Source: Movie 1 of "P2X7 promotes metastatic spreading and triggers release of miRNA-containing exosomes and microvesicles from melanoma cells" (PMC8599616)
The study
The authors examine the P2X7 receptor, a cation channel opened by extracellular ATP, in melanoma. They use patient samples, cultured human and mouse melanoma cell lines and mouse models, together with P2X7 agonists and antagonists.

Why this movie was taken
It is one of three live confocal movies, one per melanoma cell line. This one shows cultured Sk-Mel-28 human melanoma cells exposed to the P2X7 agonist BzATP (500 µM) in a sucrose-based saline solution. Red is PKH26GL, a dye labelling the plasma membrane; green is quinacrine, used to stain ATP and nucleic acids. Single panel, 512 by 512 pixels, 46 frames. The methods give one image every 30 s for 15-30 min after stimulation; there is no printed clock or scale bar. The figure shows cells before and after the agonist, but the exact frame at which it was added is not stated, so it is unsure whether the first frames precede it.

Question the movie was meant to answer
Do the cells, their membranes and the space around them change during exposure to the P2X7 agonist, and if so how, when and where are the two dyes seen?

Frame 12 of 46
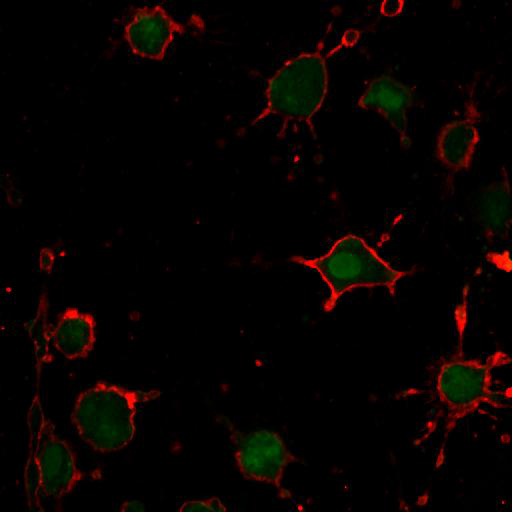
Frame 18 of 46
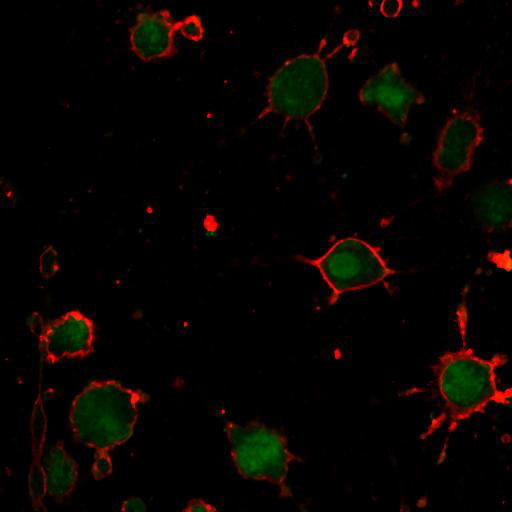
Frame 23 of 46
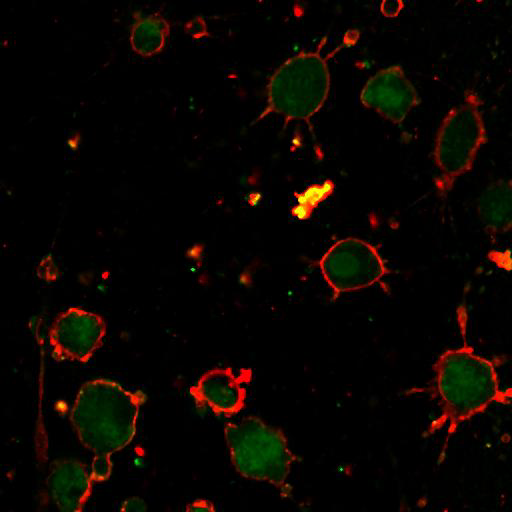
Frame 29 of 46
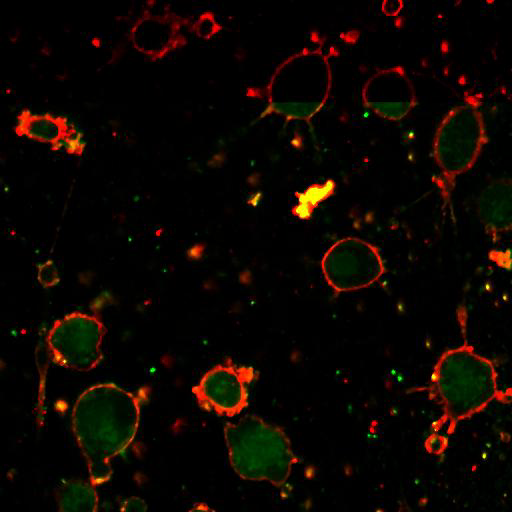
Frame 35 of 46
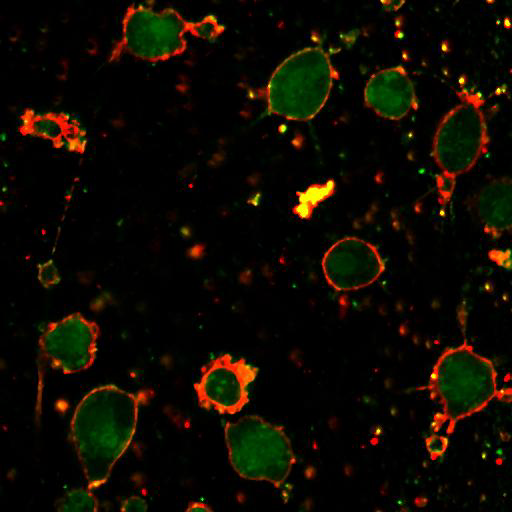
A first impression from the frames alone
Standing membrane acquires quinacrine later, so a particle with both dyes need not carry released cargo. The hollow bead on the left process is PKH26 alone around frames 13-20 and shows both dyes from about frames 22-24. Rims of the lobed upper and large lower-left cells gain quinacrine over the same period, and a small spot at the polygonal cell's former lower-right anchor appears with both dyes near frames 26-28 and then persists in place. The shared onset suggests dye or fine debris binding to exposed membrane. Particles with both dyes could then form in the medium from empty membrane, which weakens the reading that they are vesicles packed with ATP or nucleic acid.

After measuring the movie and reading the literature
Old cell membranes slowly regain a green dye
After an ATP-like drug is added to melanoma cells, a few membranes that lost the green quinacrine dye slowly regain it, so green on membrane need not mean packed cargo, but most small particles are already green when or just after they settle.

The tests that would decide this, dye added to cargo-free membrane, nuclease or apyrase treatment, and tracking of particles back to their cells, cannot be run on these movies. The tests that can be run support only the narrow half of the finding.

The study uses quinacrine as a sign that particles shed by melanoma cells may hold ATP or nucleic acid. The reader saw stationary membranes turn from red to both colours and asked whether cargo is needed.

One hollow bead on an old process shows this well. Its green-to-red ratio is at most 0.14 in frames 3-19, 0.30 at frame 24 and 0.68 at frame 36, with little change in red. It takes about seven minutes and forms a continuous ring. The left process gains less. Rim green rises in 6 of 7 cells while the interior is flat or falls, but red rises too: relative to red, only 3 of 7 gain 1.5-fold or more, three gain less and one none. Bleed-through alone is unlikely, because red-bright rims are nearly green-free in frames 3-10.

Two parts of the reading fail. The membrane had carried dye before and lost it at frame 3, so this is recovery and the membrane is not shown to be empty. The anchor spot jumps from 11 to 96 in one interval, like a particle landing.

The wider inference also does poorly. Aligned on their red signal, 35 of 44 settled spots are green within their first two frames; the median ratio then stays flat. Seven start nearly green-free and 3 of those later turn green. Drifting red dots show no gain, though that test is weak. Most settled particles are therefore loaded on arrival or within 30 s. Whether they loaded before release or in suspension is untested.

It does not clearly repeat: 0 of 2. Movie 2 membranes stay almost green-free until particles flood the field, and Movie 3 shows a small transient. There is no unstimulated control.

The best explanation is redistribution of a lipophilic dye onto some membranes, with debris adhesion as a strong rival. Mechanism and source are untested. Quinacrine binding to lipid bilayers is already published (PMC9134496), as are non-specific PKH26 particles. The paper claims only 'possible' content, its Fig. 5 shows orange rims without comment, and its vesicle release rests also on electron microscopy and particle tracking.

This is a fair, ordinary caution about dye specificity. It does not show that the particles lack cargo.

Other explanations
1) Fine double-dye debris coating standing membrane (about 25%, and likely a contributor: bright yellow nodes on bead and rims; bead G peaks at frames 35-36 with the particle load). Against: a continuous ring forms and its spread narrows.
2) PKH26 bleed-through or codec leak (about 8%). For: rim red rises in most cells and checkered green follows red early on. Against: red-bright rims are nearly green-free in frames 3-10; bead red does not rise.
3) Gain or focus change (about 10%). Against: polygonal rim rises 17 -> 28 while its interior falls 20 -> 14. Local focus shift as cells round is not excluded.
4) Cytosolic green smeared into rims: not sufficient where the rim exceeds the interior (lobed, polygonal, lower-left at frame 34), possible for the others and after frame 38.
5) For particles: vesicles released already loaded, as the authors suggest. Compatible with 35 of 44 being green at arrival or within 30 s, but loading in suspension looks the same. Dye or agonist precipitate is untested.

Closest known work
Nearest: PMC9134496 (opened, passages): quinacrine binds or intercalates in artificial lipid bilayers. Same: membrane alone can hold the dye. Differs: no cells or vesicles. Left as new: only a time course on one bead, one process and 3 of 7 rims in one movie.
PMC12087298 (opened, passages): PKH26 forms non-specific particles indistinguishable from labelled vesicles, mostly with protein-containing buffers. Same: a dye-positive particle is not proof of a vesicle. Differs: the red dye.
PMC10531279 (opened, passages): review of P2X7-driven release of ATP-containing vesicles; no dye critique in the passages returned.
PMC4750035, PMC7464812 and PMC8741769: search abstracts only, not opened (quinacrine in lysosomes; limits of PKH26 labelling).

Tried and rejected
Transient red-green pairing: 12% of 321 green dots have a red partner within 3 px against 0.3% in mismatched frames, so some moving particles carry both dyes; the rest cannot be judged because channels may be taken at different times. Drifting red dots stay at median G/R 0.11-0.13 from frame 11, no gain; counts against suspension loading, but displaced channels make it a poor test. First settling test aligned on either dye (n=46), which could bias toward green; replaced by red-only alignment (n=44). Ten brightest static spots: green lags red by 0-2 frames; a short lag that could be intensity growth or fast uptake. In a check, 18 of 44 spots rise more than 1.5-fold from first two frames to ages 5-8, but the median rise is over by the second frame. Movie 2 red clumps gain green, but red is near display saturation and particles settle over them, so not counted. A fixed crop missed the bead, redone in a check. Not possible here: dye-only, cargo-free membrane, nuclease or apyrase tests; tracking particles back to a cell at 30 s intervals.

